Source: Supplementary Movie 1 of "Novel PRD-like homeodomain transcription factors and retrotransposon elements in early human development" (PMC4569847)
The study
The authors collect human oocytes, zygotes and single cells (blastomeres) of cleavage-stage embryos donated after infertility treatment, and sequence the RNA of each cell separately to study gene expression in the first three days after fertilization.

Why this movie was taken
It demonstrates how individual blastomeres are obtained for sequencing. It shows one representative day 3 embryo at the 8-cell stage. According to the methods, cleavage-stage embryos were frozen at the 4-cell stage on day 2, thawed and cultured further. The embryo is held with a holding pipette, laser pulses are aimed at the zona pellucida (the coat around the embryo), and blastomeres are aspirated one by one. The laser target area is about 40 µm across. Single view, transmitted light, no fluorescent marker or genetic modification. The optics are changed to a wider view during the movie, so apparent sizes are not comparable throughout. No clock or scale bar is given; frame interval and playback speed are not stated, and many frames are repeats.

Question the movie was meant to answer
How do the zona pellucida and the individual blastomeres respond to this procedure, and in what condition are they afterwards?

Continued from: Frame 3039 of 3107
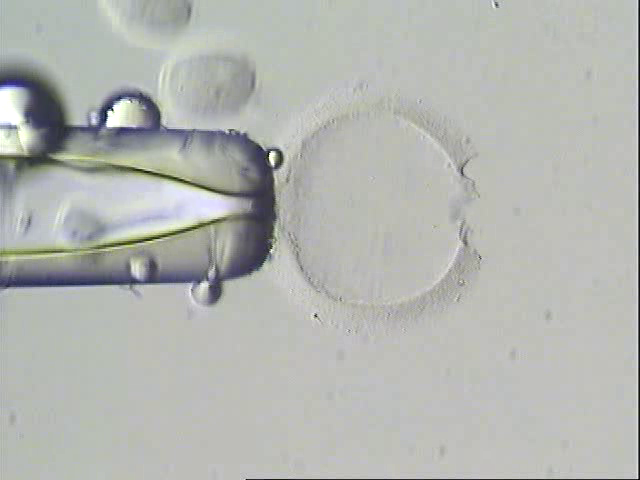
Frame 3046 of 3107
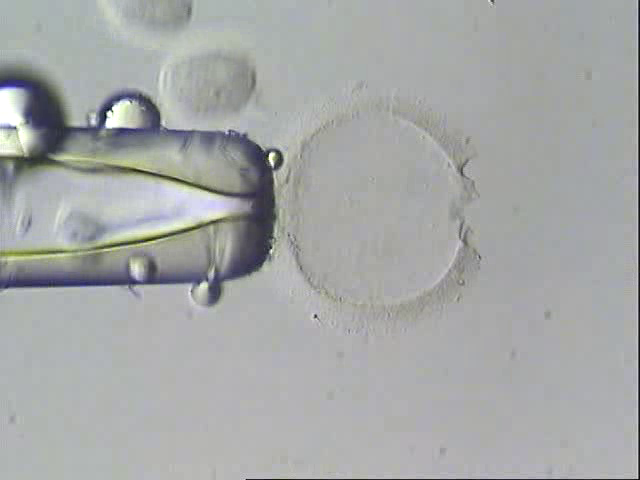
The empty zona and the freed blastomeres do not visibly change over this short interval. The coat keeps its nearly round outline and its scalloped gap, with the same haze between the stumps, so it neither sags nor closes now that no cells support it. This agrees with a shape held by the glycoprotein network itself, although so brief a span could not reveal slow relaxation.

The two blastomeres outside the coat stay in place. The clearer one remains oblong and granular, with a continuous border and no new bleb or sign of lysis; the other is partly outside the field and too soft in focus to judge as well. Their unchanged shape over this interval cannot separate slow recovery from lasting deformation. The field dims, more strongly on the side away from the holding pipette, which points to illumination rather than to a change in the cells or coat.

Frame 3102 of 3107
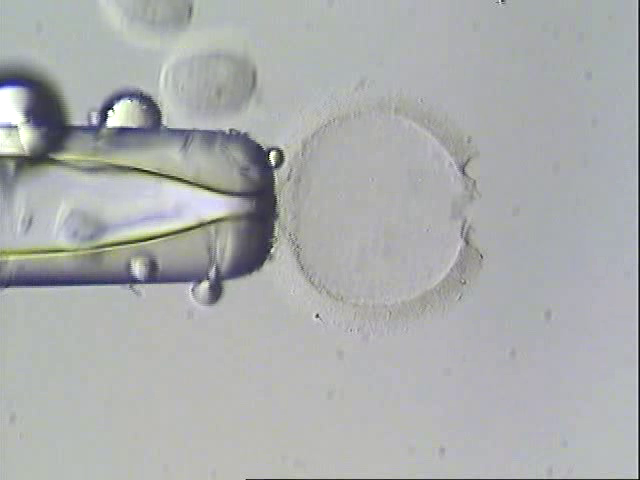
The emptied zona and the two freed blastomeres remain visibly unchanged to the end. The coat keeps its nearly round outline and scalloped gap, and a tiny shift is shared by coat, cells and pipette, so it reflects stage or camera movement rather than relaxation or cell motility.

The clearer blastomere is still oblong and granular, with no new bleb, swelling or loss of contents. Paler margins at its ends could be organelle-poor peripheral cytoplasm or a focus effect, so I would not read them as injury. The other cell is too blurred and cut off by the field to judge closely.

Overall, the zona responded as an elastic shell: laser heating removed material locally, and it recovered its shape after repeated indentation. The blastomeres separated and deformed strongly under suction without visible rupture. Only two can be seen afterwards, so the condition of the rest is unverified, and intact outlines do not establish viability or an undisturbed transcriptome.

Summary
The zona, a cross-linked glycoprotein shell, enclosed rounded, uncompacted blastomeres whose contacts were weak enough for suction to separate most of them. From frames 1 to 498 the embryo was rolled, brought to the holding pipette and towed by it without visible injury. Optical switches hid it around frames 505–533 and 1939–1975. A first notch appeared in the zona near frame 1255, most likely from laser heating, and took most of the coat's visible thickness. Three more followed near 1400, 1525 and 1672, and the thin remaining wall vanished in one step between 1813 and 1819, at least in the focal plane, while neighbouring cells stayed smooth and granular. From about 2203 to 2917 a biopsy pipette repeatedly indented the zona and emptied it. Blastomeres flowed into the bore behind rounded fronts, as expected if the cortex deforms while the membrane stays sealed; one attempt failed and the cell slipped back. At least seven removals can be followed, the last two cells leaving together. The zona sprang back after each indentation and at the end stood empty, nearly round and still open, with two freed blastomeres in view. Real durations are unknown because frame interval and playback speed are not given.

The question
The movie answers this partly. The zona's response is clear: it lost material locally and stepwise (1255–1819), folded and recovered during aspiration (2203–2917), and kept its shape and gap without cells (2929–3102). The blastomeres' immediate response is fairly clear: no visible lysis or blebbing beside the laser site, then strong deformation without visible rupture, with whole rounded cells seen inside the bore (2605, 2671). In a clinical series 2.5% of blastomeres lysed after laser opening, during later handling rather than during drilling or aspiration [PMC3096917]. One round body in the bore before the last cells entered was a fragment or polar body; another at their leading end could be a bleb. Final condition is only partly shown: two freed cells remain in view, one oblong with a continuous border and one blurred and cut off. Viability, nuclear integrity and RNA changes cannot be judged.

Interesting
1. The empty zona stays nearly round and its gap neither closes nor gapes (2929–3102). Its resting shape probably resides in the filament network, with little tension at the cut. I am fairly confident for this short span. Micropipette aspiration and longer imaging of emptied zonae, with indentation at sites near and far from the cut, would test this.

2. The clearer freed blastomere first appears as a flat-sided capsule about as wide as the bore, then rounds only in part: its length is about 1.6 times its width by 2653–2713 and about 1.4 from 2749 onward. Slow cortical relaxation after moulding by the pipette is the simplest reading; lasting cytoskeletal change, contact with the dish or altered focus and orientation could contribute. Confidence is moderate for the moulding and low for the relaxation. Timed imaging at fixed focus, with membrane, F-actin and DNA dyes and a viability assay, would separate these.

3. One of the last two blastomeres stretched into a tapered neck as the other was aspirated, and both entered together (2785–2911). A remaining adhesion probably carried the load, though an unfinished cytokinetic bridge or suction alone could do so; confidence is moderate to low. In human embryos E-cadherin is mainly cytoplasmic until it moves to contacts on day 4 [PMC3447721], and biopsy is often done in calcium- and magnesium-free medium [PMC3096917], which is not stated here. If the medium lacked calcium, a bridge becomes likelier. Comparing media, with midbody staining or dye transfer, would tell.

